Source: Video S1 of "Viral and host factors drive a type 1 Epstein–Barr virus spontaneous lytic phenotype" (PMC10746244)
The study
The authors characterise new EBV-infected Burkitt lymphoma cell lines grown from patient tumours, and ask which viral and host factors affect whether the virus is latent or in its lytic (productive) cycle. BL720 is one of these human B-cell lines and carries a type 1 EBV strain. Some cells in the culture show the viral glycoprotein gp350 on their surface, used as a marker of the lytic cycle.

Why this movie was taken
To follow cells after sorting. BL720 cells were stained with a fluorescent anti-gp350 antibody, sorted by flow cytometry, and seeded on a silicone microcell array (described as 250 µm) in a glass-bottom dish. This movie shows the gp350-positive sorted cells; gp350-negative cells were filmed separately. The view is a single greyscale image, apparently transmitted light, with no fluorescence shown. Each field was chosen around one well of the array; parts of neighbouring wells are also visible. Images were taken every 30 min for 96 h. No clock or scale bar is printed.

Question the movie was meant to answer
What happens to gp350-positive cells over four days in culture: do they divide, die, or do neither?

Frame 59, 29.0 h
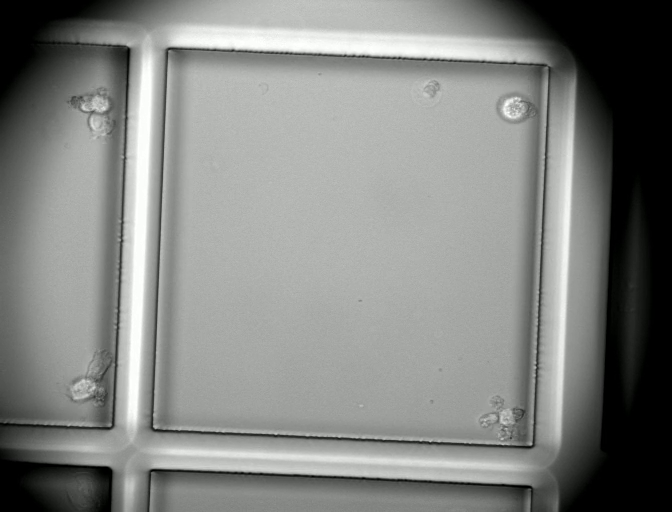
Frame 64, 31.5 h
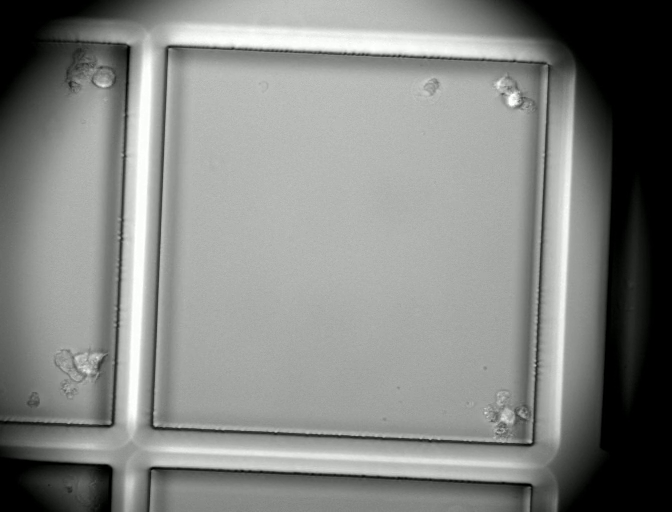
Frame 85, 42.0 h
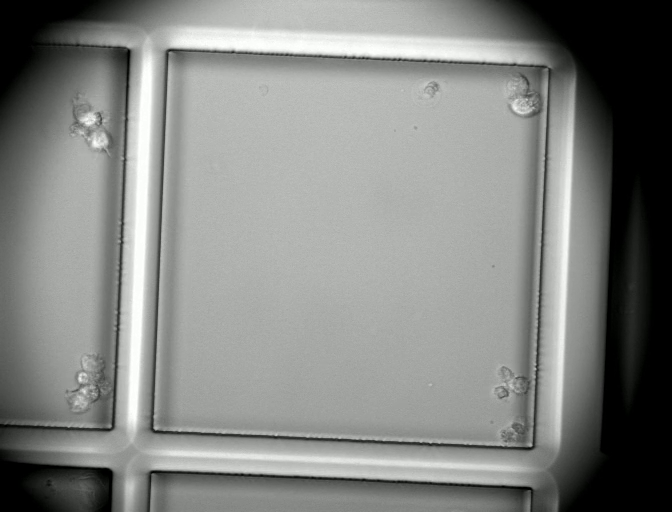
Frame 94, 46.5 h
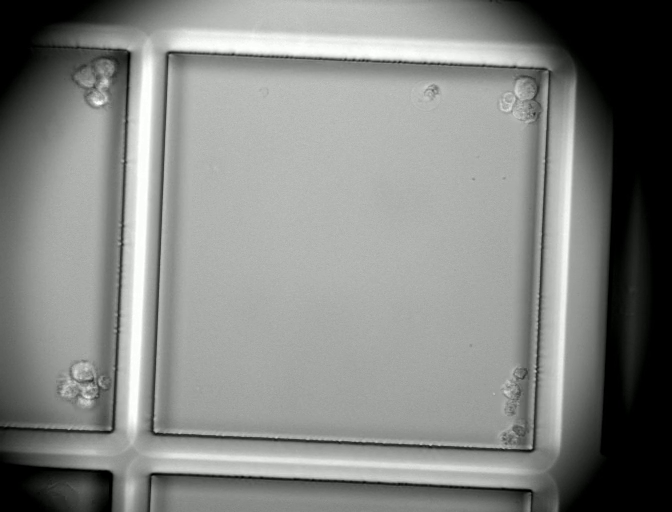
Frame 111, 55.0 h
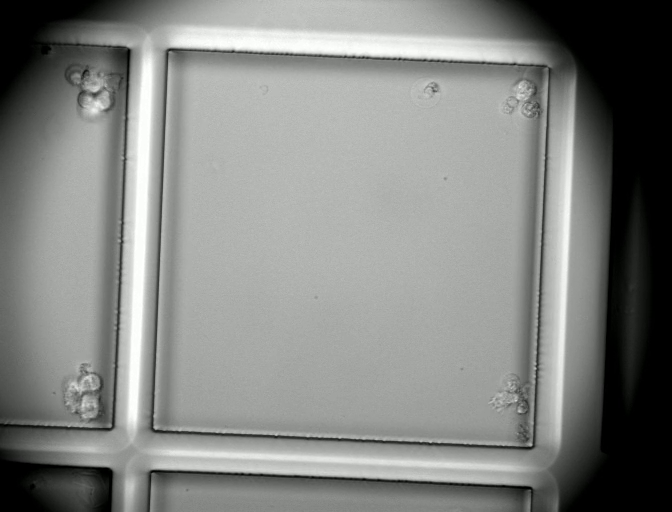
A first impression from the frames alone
Two sisters of a gp350-sorted cell die almost together about a day after birth. Seen: one rounded cell becomes two by 29.5 h. Both crawl for many hours, turn granular and develop ballooned membranes within a few hours of each other (about 48-55 h), while other groups stay motile. Inference: they may have inherited a common clock, such as a slow lytic programme, viral load or damage. Sharing a corpse or a local insult is an alternative. If inherited, a gp350-positive cell can pass a delayed death to its progeny instead of dying itself.

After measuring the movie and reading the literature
Sorted lymphoma cell divides, then both daughters die
In two movies a lymphoma cell sorted for a late viral protein divided and both daughters later died without dividing again; they died within hours of each other in one movie but about 15 hours apart in the other, so two families show a shared fate but not a shared death clock.

What is missing comes first. The claim of an inherited clock needs many sister pairs, touching non-sisters as a control, and a lytic marker. These movies offer two complete pairs, no reporter, and crowded groups whose kinship is lost. The timing claim met its only repeat and failed.

What is seen: in Video S1 a single crawling cell rounds at 28-29 h and is two cells at 29.5 h. Both daughters crawl for half a day, become large and round, and die near 46-53 h. The lower turns granular by 46-47 h and balloons at 51-52.5 h; the upper stays smooth to 49.5 h and is shrunken and granular by 51.5 h, without a clear balloon. By granularity the gap is about 3.5-5 h; by balloon fading against collapse it is shorter and the order reverses. Another group in the well went on moving, apart from a dip at 42-48 h.

In Video S4 a cell divides at about 22 h in open floor. Both daughters become round at about 47.5-50 h and later die, but about 15 h apart, near 63 h and 77-79.5 h. A shape index supports the rounding, though it describes the pair as a whole and a nearby corpse inflates its earlier values. A third pair, in S2, was alive at about 20 h of age when lost in a cluster. So both sisters died undivided in 2 of 3 pairs, and close together in 1 of 2.

What is untested is cause. The gp350-negative movie has similar balloon-like deaths, many within about a day, so the appearance is not specific to sorted lytic cells. A group of unknown kinship in S1 stops moving within 1-2 h, so neighbours can also fail together. Against pure contact, one S4 sister stayed intact about 15 h beside a ballooned one.

For the source paper, the useful point is narrow. Fig. 4B counts a well as division if any cell divided, and its example appears, by eye, to be the S4 cell, shown only to 31 h; both of its daughters later die. That does not contradict division, and other families in S2, S3 and S5 appear to expand.

Shared sibling fate is established in B cells and, with a distance control, in cancer cells. I commit to ordinary shared fate with variable timing, at about 40%, as a small new case of a known kind.

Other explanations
1. Shared contact, corpse or local insult, about 30%. FOR: sisters touch throughout in both pairs; in S1 a left-lower group of unknown kinship stops moving within 1-2 h at 85.5-87 h; in S6 many neighbours collapse over about 68-93 h. AGAINST: one S4 sister stayed intact about 15 h beside a ballooned one. Not tested with non-sisters.
2. Inherited slow lytic programme, viral load or damage, about 15%. FOR: sorted as gp350-positive. AGAINST: balloon-like deaths also occur in the gp350-negative movie; no marker. Untested.
3. Failed second mitosis or arrest near division, about 10%. FOR: the S4 pair's joined area rises from about 1,400 to 2,000 px and both stay round 15-30 h. AGAINST: area is projected and includes corpse material; the mother-size bin (about 1,100 px) includes two frames after division; no chromosome marker. Untested.
4. Passing cells mistaken for sisters, or imaging artefact, under 3%: each mother was followed alone before division.

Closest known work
Nearest: PMC2880079 (opened passages): B-lymphocyte siblings share the fate of dividing or dying; discordant in under 20% even mid-response. Same: shared sibling death. Differs: stimulated normal lymphocytes.
PMC6139340 (opened passages): sorted B cells in microgrids, strong sibling concordance of division or death. Differs: no virus.
PMC6299096 (opened passages): HCT116 after cisplatin, sister apoptosis-time correlation about 0.64 (93 pairs), unrelated cells at similar distances less alike: the control missing here.
PMC11563402 (search abstract only, not opened): divergent states after EBV reactivation; no lineage tracking in the opening.
Left as new: only that 2 such pairs occur among sorted gp350-positive BL720 cells. EBV and gammaherpesvirus searches returned no sister-death study in titles or openings; this is not proof of absence.

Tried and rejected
Tight synchrony as the finding: met in 1 of 2 pairs, rejected as a general claim. Automatic S1 mask: merged with the wall, discarded. S1 frame difference as a death clock: too jumpy. S3 and S5 as extra pairs: crowded; the S5 upper-left cell dies at about 22-23 h beside a companion not seen born with it. S2 pair: born about 31 h, both motile at 51.5 h, censored. S6: deaths could not be assigned to sisters. Not run: non-sister comparison, computed match to Fig. 4B, blinded death scoring.

